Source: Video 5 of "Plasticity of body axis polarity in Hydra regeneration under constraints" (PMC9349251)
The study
The authors cut tissue rings from the body column of two Hydra, fuse them in chosen orientations, and film regeneration to learn what determines where a head forms. The animals are transgenic Hydra vulgaris (AEP) expressing lifeact-GFP in the ectoderm.

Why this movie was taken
It is an example of the Foot-to-Foot (F2F) configuration. Two rings, one from above (U) and one from below (L) the body midpoint of separate donors, are joined at their originally foot-facing sides, so both free ends were originally head-facing. The rings are held on a wire for about 6-8 h, then released and filmed at room temperature with a 5x objective. Colours mark donor tissue: green is Texas Red 3 kD dextran, magenta is Alexa Fluor 647 10 kD dextran; lifeact-GFP is not what the green shows. The caption does not say which colour is U. In the frames, bright field is left and fluorescence right (the caption gives the reverse). Clock: hours:minutes after excision, 09:30 to 40:45, about 15 min per frame. Scale bar 200 µm.

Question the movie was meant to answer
What body form does a foot-to-foot doublet regenerate, and where do structures appear relative to the two rings?

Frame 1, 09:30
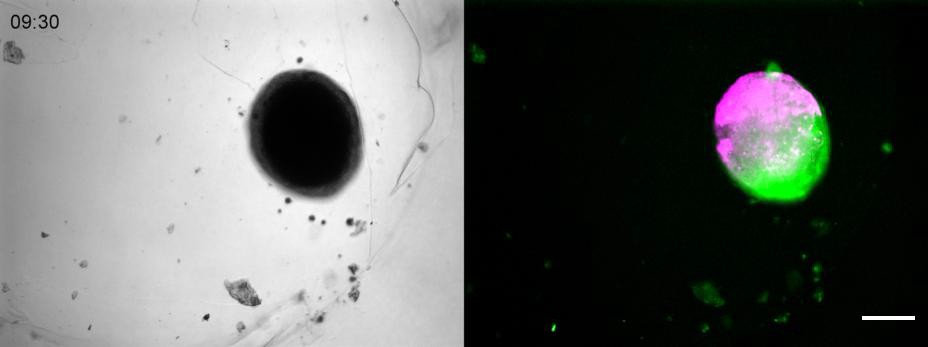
A Hydra body column is a tube of two epithelial layers, ectoderm and endoderm, separated by mesoglea. In intact Hydra, a Wnt-based organizer at the mouth end maintains the head, and graded head-forming potential and inhibition along the column help keep other heads from forming. Excised tissue retains polarity, and its ectodermal actin fibres are normally aligned with the body axis. Here the two rings' polarities conflict: both free ends once faced a head, while the junction joins two foot-facing sides. If each ring follows its own polarity, heads could form at both ends with a foot between them; if one ring dominates or the axis is remodelled, a single axis could result. Inherited position adds a bias: both free ends have head-facing polarity, but the U ring's comes from nearer the old head than the L ring's.

At 09:30 the doublet has already rounded into a compact ovoid roughly 0.5 by 0.42 mm, with no tentacles, mouth cone or foot visible. Its dense, opaque tissue has a smooth outline, suggesting that the open ends have sealed, although the lumen cannot be seen. Texas Red and Alexa 647 tissue still occupy opposite poles, so donor identity remains readable. They meet along an uneven border, where an Alexa 647 patch reaches down one flank; overlapping signal there may be tissue seen through depth rather than mixed cells.

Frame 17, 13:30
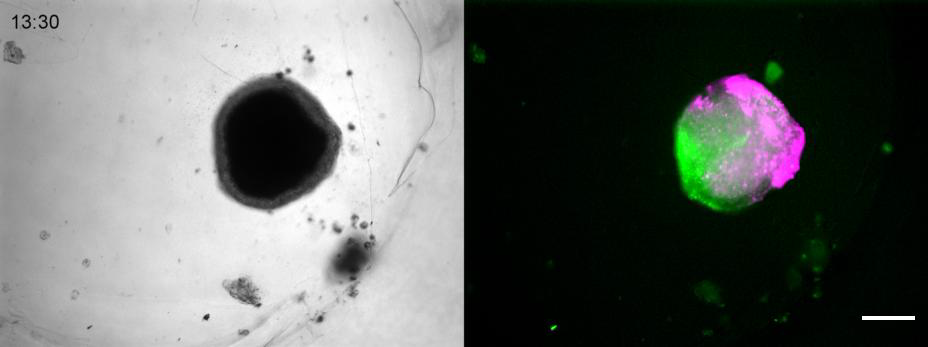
The doublet is still a closed, unpatterned spheroid, but it now moves, changes shape and sheds material. Its projected area rises by less than a tenth by 10:45 and falls again by 11:45, so contraction or a slight tilt can explain it as well as fluid uptake into a sealed lumen. A diffuse dark cloud first shows at its Texas Red end at 11:45, is not seen from 12:00 to 12:30, reappears from 12:45 to 13:15, and by 13:30 remains outside as a dark clump. The tissue has probably expelled dead cells and debris, either from the lumen or from the wound surface; no opening is identifiable. At 12:30 a paler, weakly labelled spot lets more light through the middle of the body, so the tissue there is probably thin or overlies fluid. The pale rim around the dark core is probably mostly clear ectoderm, with opaque endoderm and lumen contents inside.

At 13:15 the doublet is drawn out to nearly 0.6 mm, and by 13:30 it has turned, swinging the Alexa 647 region to one side, where it bulges into a blunt corner. Ectodermal muscle-process contraction could produce this, so one frame does not make it a head or foot. The two donor territories remain distinct, so the turn reflects whole-body movement rather than large-scale cell mixing.

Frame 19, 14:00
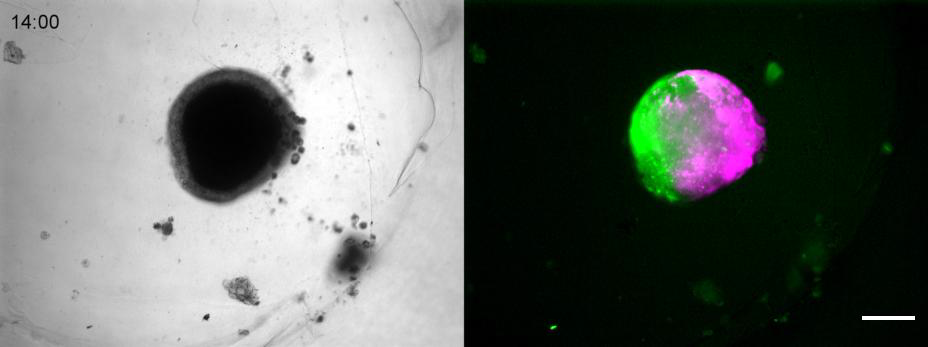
The doublet's corner was a passing deformation, not the start of a head or foot. The Alexa 647 tissue draws out into a sharper point by 13:45, then rounds off by 14:00, when a cluster of round, cell-sized bodies or small clumps lines that same face. The shared location suggests that the wall was under local strain and that the doublet expelled dead cells or lumen contents there, perhaps through a brief opening at a weakly healed site. No hole is visible, and shedding from the outer surface would look similar. The bodies carry little dye signal, so they need not be labelled Alexa 647 tissue.

The body stays about the same size, so any leak did not noticeably deflate it. It also shifts away from the earlier debris and turns slightly, probably through muscle-process contractions in the epithelial cells. Texas Red and Alexa 647 tissue still occupy opposite sides, and no axis is visible yet.

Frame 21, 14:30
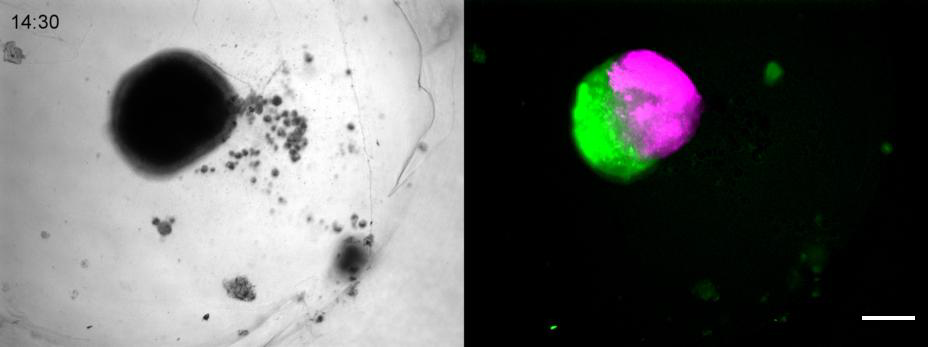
The doublet is still shedding cell-sized bodies from its Alexa 647 side, and the release now looks more localized. The clump that lined this face at 14:00 stays in place as the doublet moves away. By 14:30 new bodies form a trail from the clump back to a blunt point on the Alexa 647 tissue. This strengthens the case for a weak or incompletely healed site there that lets out dead cells or lumen contents, although no hole is visible and a few bodies also lie along the neighbouring flank. The bodies remain essentially dye-free, so most are probably not labelled wall tissue.

The doublet keeps roughly the same size, so any opening has caused no obvious deflation. It moves roughly 0.2 mm, mostly after 14:15, while turning; muscle-process contractions, recoil from expulsion or fluid drift could all contribute. The turn, perhaps with a focus change, brings a broader Alexa 647 surface into view. The two donor territories remain separate, and the blunt point cannot yet be called a head.

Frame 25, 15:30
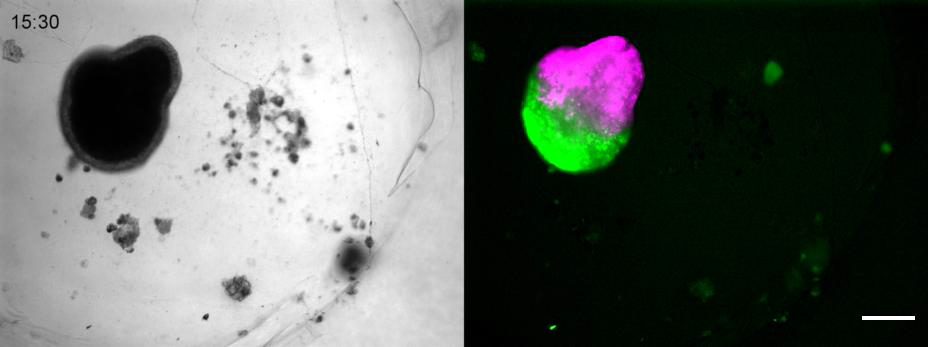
The doublet is actively contracting, and its Alexa 647 half repeatedly changes shape without yet building a lasting structure. It pushes out as a broad blunt lobe at 14:45, is drawn back into a smooth ovoid by 15:00, and bulges again by 15:30 with a concave shoulder beside it. Reversal within about 15 minutes is too fast for growth and fits contraction of epithelial muscle processes, which probably squeezes the lumen contents against a more yielding part of the wall. The lobe lies near the Alexa 647 pole, perhaps at the same site each time, but turning of the body makes that uncertain.

Between 15:00 and 15:15 new, largely dye-free clumps appear off the Texas Red pole, and a small body still clings there at 15:30. This weakens the earlier idea of one leaky site: shedding occurs at both poles, perhaps where the former free ends closed. The donor territories stay separate, and no head or foot is recognizable.

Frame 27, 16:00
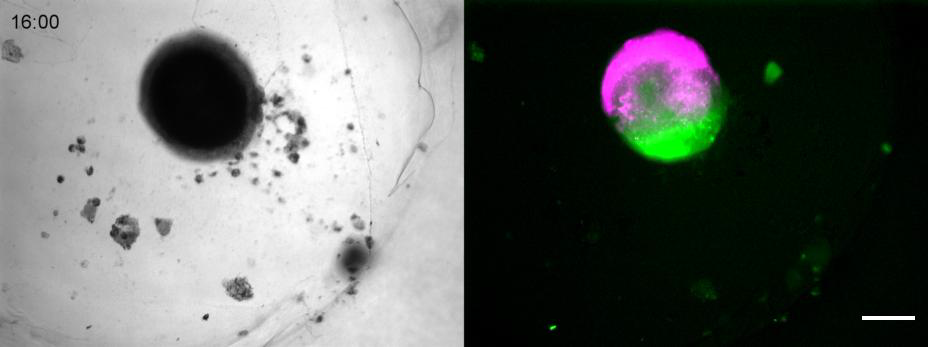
The doublet has relaxed its Alexa 647 lobe back into a nearly smooth sphere, so this bulge too was a temporary contraction shape rather than an outgrowth. By 15:45 the lobe has flattened to a blunt corner, and by 16:00 that is gone. The body stays about 0.45–0.5 mm across, so rounding probably reflects muscle processes relaxing and lumen pressure spreading evenly over a closed wall, with no clear sign of swelling or collapse.

The doublet also turns and travels about 0.3 mm, mostly before 15:45. The turn exposes a flank where Alexa 647 patches surround a weakly labelled, Texas Red-tinged area. This probably shows an interdigitated donor border, or deeper tissue seen through the wall; rapid cell mixing is unlikely because both poles keep their identity. The doublet leaves small clumps behind near its former Texas Red pole, but the debris now touching its flank is old material it has moved against. No axis is visible.

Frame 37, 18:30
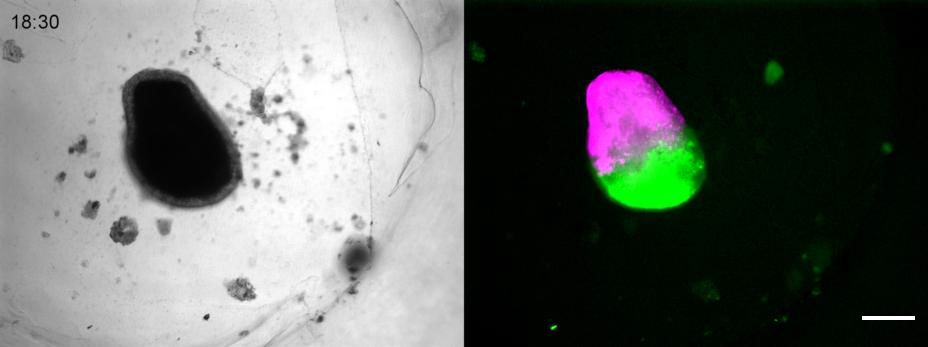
The doublet makes its strongest stretch so far and then alternates between rounding up and milder elongation. Between 16:00 and 16:15 it goes from near-spherical to about 0.67 mm long by 0.37 mm wide, along the line between the donor poles, with the Alexa 647 half drawn into a narrow, slightly curved end. By 16:30 it has shrunk back to an ovoid of about 0.54 by 0.42 mm, so this was contraction of muscle processes, not growth. It is rounder at 16:45 and 17:15, carries a blunt corner at the Alexa 647 pole at 17:00, and by 18:30 is pear-shaped, about 0.58 mm long, with the same half narrowed. In intact Hydra, longitudinal ectodermal processes shorten the body and circular endodermal ones narrow it. The repeated direction of the larger stretches therefore suggests that both rings retain muscle alignment along their original axes, although fibres are not visible here. An axis of deformation does not show which end will be a head.

The dark core sits inside an even, distinct rim, consistent with a continuous epithelium. The patchy Alexa 647 area fills in and reappears as the body moves, favouring a changing view or depth overlap over cell mixing. There is little obvious new shedding.

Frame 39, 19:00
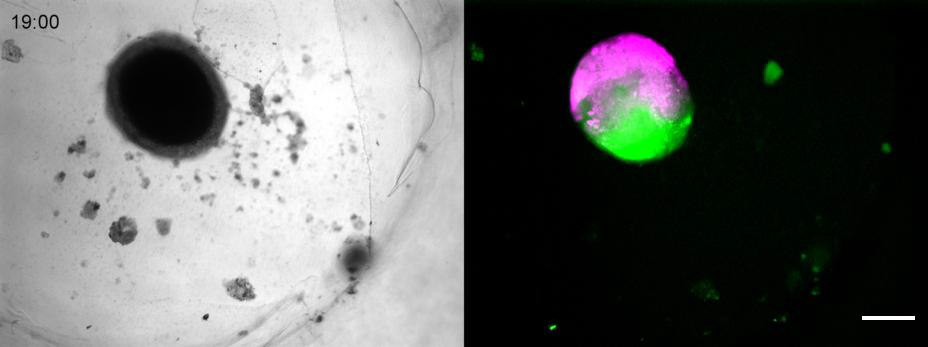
The doublet has let its pear shape go, so the narrowed Alexa 647 end was another temporary contraction state rather than a growing head. Most of the change is over by 18:45, when the drawn-out half has shortened and widened and the body is nearly round. At 19:00 it remains a slightly oval spheroid about 0.46–0.48 mm across. Shortening along the line between the donor poles while the waist widens fits longitudinal ectodermal processes contracting, circular endodermal ones relaxing, or both. The paler wall looks broader at 19:00, perhaps because the epithelium thickens as it shortens, though a focus change could do the same.

A Texas Red tongue now reaches between Alexa 647 patches, probably because the doublet has turned to show a different part of the interlocking border; both poles keep their identity. Small bodies lie where the Texas Red pole had been, either freshly shed or uncovered as it moved away. No tentacles, mouth cone or foot is visible.

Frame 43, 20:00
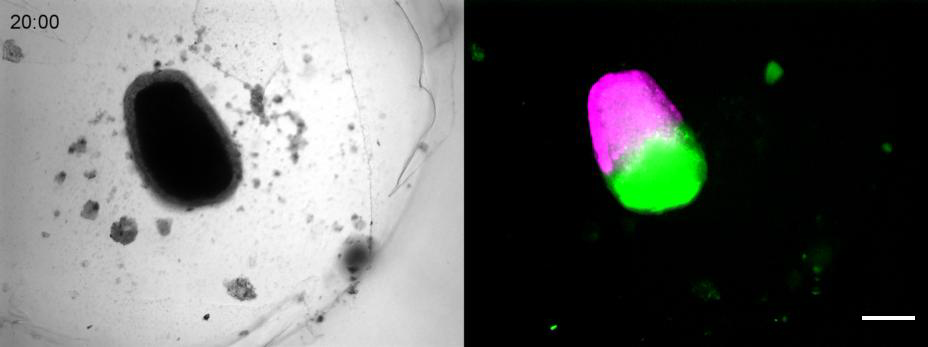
The doublet now stretches and rounds up within 15 minutes, and each stretch recovers nearly the same tapered form along the line between the donor poles. It is elongated at 19:15, nearly round at 19:30, broad with a blunt Alexa 647 corner at 19:45, and about 0.57 mm long by 0.36 mm wide at 20:00. Alternating longitudinal and circular muscle-process contraction explains these reversals better than growth. The repeated narrowing of the Alexa 647 half suggests a mechanical difference between the rings, perhaps in muscle alignment or tone. The wall looks thicker at that end at 20:00, but this may pass and does not identify a head.

The patchy Alexa 647 border at 19:00 returns in a similar arrangement at 19:45, while both elongated states show a cleaner oblique boundary. The doublet is therefore probably rolling to show different faces of a stable, interlocked junction. No tentacles or foot is visible.

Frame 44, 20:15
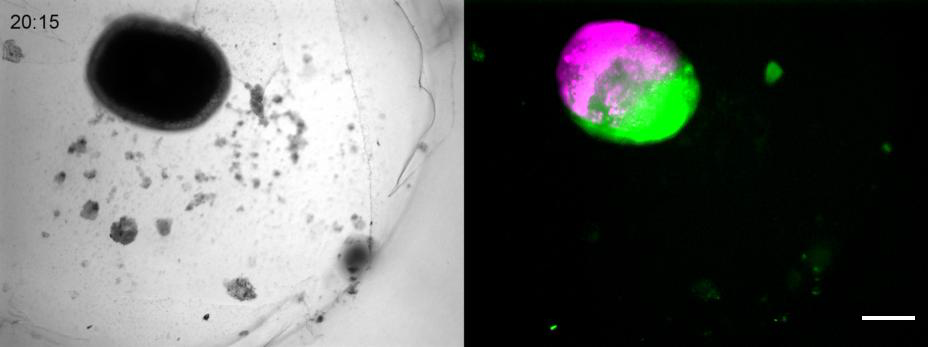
The doublet has relaxed its tapered form again: the Alexa 647 half widens until both ends are similarly blunt, leaving an ovoid about 0.54 mm long by 0.41 mm wide. The pale wall is fairly even all round, so the thicker wall at the Alexa 647 end at 20:00 was temporary and not the start of a head. Because the waist broadens with little loss of length, relaxing circular endodermal processes could explain the change better than strong longitudinal shortening, although a roll that shows a broader side would look similar.

The doublet also travels almost 0.25 mm and turns, bringing back the face where Texas Red tissue reaches between Alexa 647 patches. That return supports a stable, interlocked junction over rapid cell mixing. The long axis now lies oblique to the line between donor poles, so the earlier idea that stretching follows that line holds only loosely. No tentacles, mouth cone or foot is visible.

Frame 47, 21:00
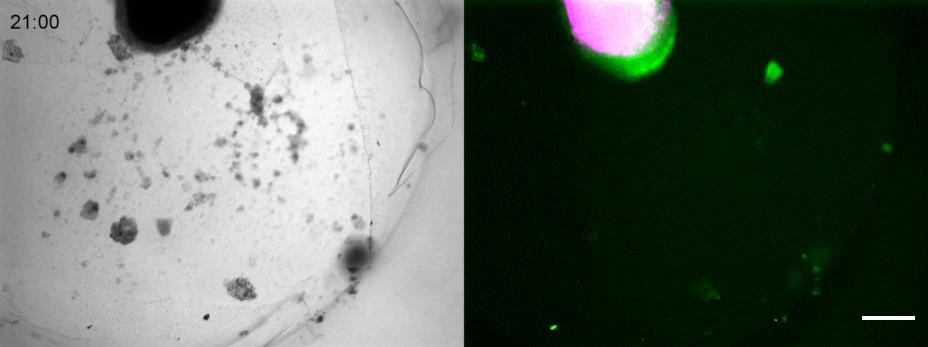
The doublet keeps contracting and travelling, with no lasting outgrowth in the tissue that remains visible. By 20:30 the long ovoid of 20:15 has shortened into a nearly round body about 0.45 mm across, a fast, probably muscle-driven change like earlier ones. It then moves partly out of the field, so from 20:45 its length and hidden pole cannot be judged. The visible end stays blunt.

The doublet also turns. At 20:30 Texas Red and Alexa 647 tissue meet along a fairly simple border. By 20:45 an Alexa 647 strip extends down one flank, and by 21:00 strong Alexa 647 signal overlies much of the visible part, with a Texas Red rim. This fits a new view of the same interlocked halves better than cell mixing. The near-white overlap at 21:00 coincides with a brighter background, so it is not evidence of dye transfer.

Small bodies lie beside the Alexa 647 half at 20:30, and a larger clump adjoins the doublet at 21:00. Either could be freshly shed or merely uncovered.

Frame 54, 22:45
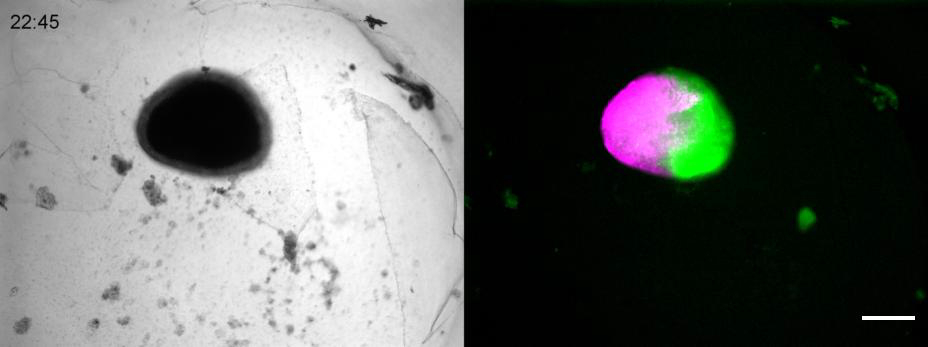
The doublet is still a closed, unpatterned ovoid at about 22:45, and no axis has emerged during the time it was mostly out of view. The field has been re-centred, so its jump into full view is mainly stage movement; against the debris it has travelled only about 0.15-0.2 mm since 22:30. It measures about 0.51 mm by 0.41 mm, close to 20:15, with a continuous, fairly even wall, so there is no sign of net swelling or collapse. The visible end keeps changing between pointed and rounded, as expected of muscle-process contraction.

Around 22:00-22:15 a weakly labelled notch separates two Alexa 647 lobes, with Texas Red tissue showing nearby at 22:15. By 22:30 the body has turned it out of view, so it probably belongs to the interlocked border rather than a budding structure. Overlap at 22:45 is confined to a jagged seam, which supports reading the broad 21:00 overlap as optical, and both poles keep their donor identity.

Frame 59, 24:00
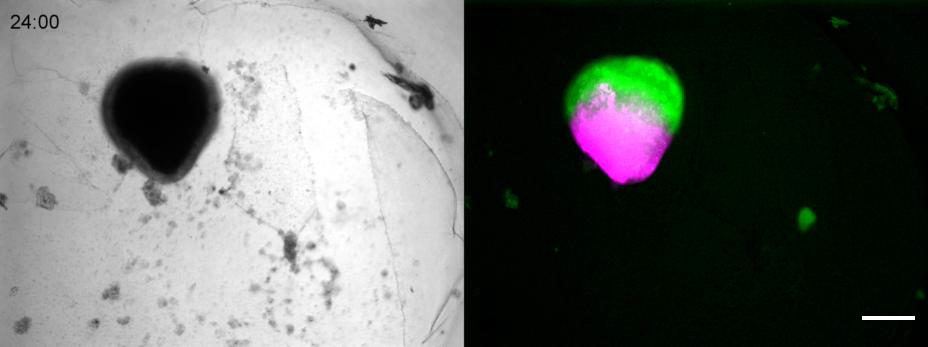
The doublet now bends as well as tapers, so its muscle-process contraction is not symmetric around the body. It is a blunt-cornered spheroid at 23:00 and a bean by 23:15, with the Alexa 647 flank drawn concave and Texas Red tissue along the convex back. It fills out by 23:30, lengthens to about 0.52 by 0.38 mm at 23:45, then by 24:00 shortens into a top shape, its Alexa 647 half narrowed to a blunt point. The bend suggests stronger local contraction in the Alexa 647 flank, or longitudinal processes shortening on one side.

The long forms at 23:15 and 23:45 lie more along the donor border than across it, further weakening the earlier claim that stretching follows the line between donor poles. The pointed end resembles earlier reversible states and is not yet a head.

A speckled Alexa 647 patch stays at the seam throughout, supporting a stable junction. Its patchiness could reflect interdigitated cells or offset ectodermal and endodermal borders.

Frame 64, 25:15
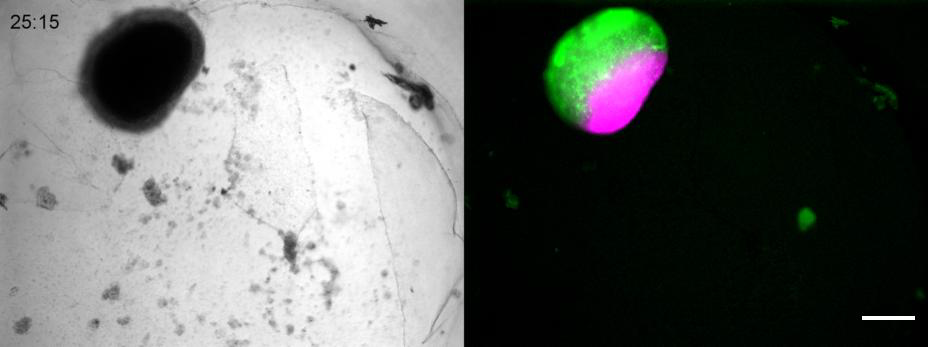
The doublet relaxes the pointed Alexa 647 end within about 30 minutes, so it too was a muscle-driven contraction state and not a head. The point survives at 24:15, with one flank drawn concave, and is gone by 24:30, when the body is a smooth ovoid. It becomes squarer and less elongated at 25:00, then lengthens again to about 0.53 by 0.41 mm at 25:15, with no clear net swelling or collapse.

The elongated forms at 24:30, 24:45 and 25:15 again lie largely along the donor border, while the Alexa 647 half flattens along its side. Muscle alignment may therefore no longer simply follow the original ring axes, but a tilted view or uneven contraction could give the same outline.

Between 24:30 and 24:45 the doublet also turns, replacing the speckled Alexa 647 patch with a sharper border dotted with Texas Red. The speckling thus marks one face of the seam, and both donor territories stay distinct. No tentacles or foot is visible.

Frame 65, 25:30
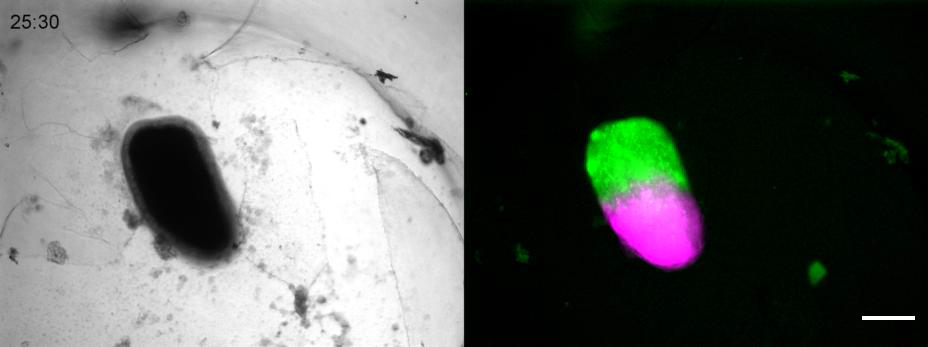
The doublet has stretched into a blunt-ended cylinder about 0.62 mm long by 0.36 mm wide, compared with 0.52 by 0.41 mm at 25:15. It is a little shorter than the tapered 0.67 mm stretch of 16:15, but now both halves are almost equally narrow. Narrowing along the whole body within 15 minutes fits coordinated contraction of circular endodermal processes with longitudinal ectodermal processes relaxing, rather than growth.

The stretch now runs from donor pole to donor pole, with the seam crossing the body as a fairly transverse, slightly ragged band. This weakens the 25:15 suggestion that muscle alignment had departed from the original ring axes; those border-parallel shapes may have come from tilt or uneven contraction. Both rings can therefore act along one contraction axis, but this does not reveal which end, if either, will be a head, and the stretch may reverse.

Relative to the debris, the doublet has travelled almost 0.3 mm; the clumps against its Alexa 647 flank were already there. A bright Texas Red spot at one corner is probably uneven label, and no tentacles or foot is visible.

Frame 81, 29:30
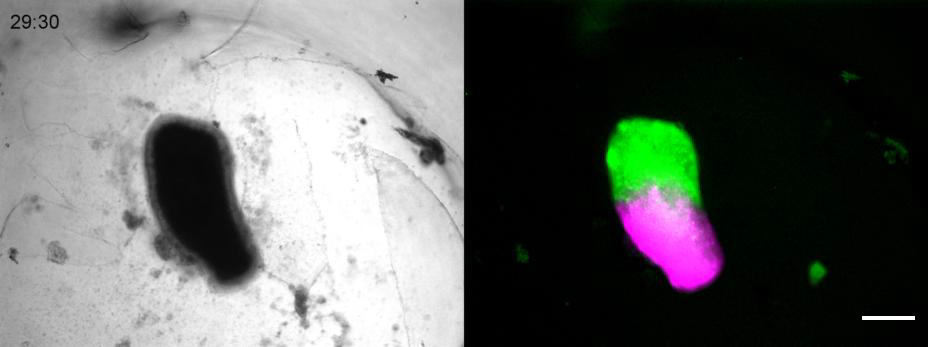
The doublet has abruptly stopped rolling and travelling and now shortens and stretches on the spot, along a consistent axis between the donor poles. Its centre, which had moved roughly 0.06-0.09 mm per quarter hour in typical earlier intervals, moves about 0.02 mm from 25:45 onward. From 25:45 it repeatedly flattens to about 0.4 mm between the poles and 0.5 mm across, with longer or round forms at 26:15, 27:15, 28:15 and 28:45. After another flattening at 29:00 it extends within 15 minutes, and by 29:30 is about 0.7 mm long, slightly longer than at 16:15. Such reversibility fits muscle-process contraction; at 25:45 the outline even changes between the bright-field and fluorescence exposures, so single contractions are quicker than the sampling. The repeated direction strengthens the idea of one shared contractile axis spanning both rings.

From 26:45 the same toothed seam stays in view, and the Texas Red spots keep their places at one corner, so the doublet has barely rolled. In the 29:00-29:30 extension the Texas Red pole shifts less than the Alexa 647 pole. Adhesion is possible, as basal disc cells of a Hydra foot secrete glue (PMC5080974), but no foot is visible and friction or snagging would look similar.

At 29:30 the Alexa 647 half curves and narrows to a blunt tip about 0.2 mm wide behind a slight constriction. This could be local circular contraction or early shaping of an end; unless it persists, it cannot be called a head or foot. No tentacles are visible.

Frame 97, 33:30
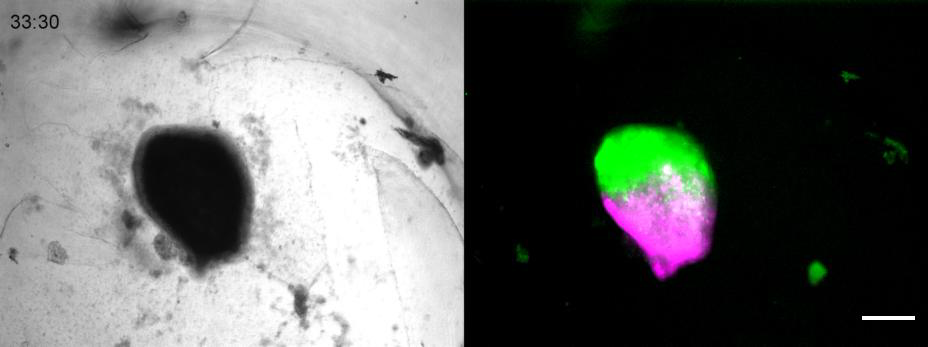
The doublet now carries its first structure that outlasts a contraction: a small nub, roughly 0.1 mm wide, at the Alexa 647 pole. The broader tip of 29:30 was only a reversible shape, lost by 29:45-30:15, partly redrawn at 30:45 and erased when the body flattened along its axis at 31:00. The pole is smooth at 31:45 and forms a blunt narrow end at 32:00; from 32:15 this end comes to a distinct small point. The point stays when the body shortens into a wide oval at 32:45 and is a clear nub when it lengthens again to about 0.63 mm at 33:15. Persistence through opposite contraction states points to local tissue shaping, probably an early tentacle bud, mouth cone or foot; its form does not yet say which. A head structure would fit this end's original head-facing polarity. Adhering debris is less likely, since the nub carries Alexa 647 signal.

The Texas Red pole stays broad and smooth, so any patterning is visibly ahead in one ring. The same seam peak remains in view while overlap behind it becomes speckled, so rolling does not explain this well; layered tissue, focus or limited cell movement could.

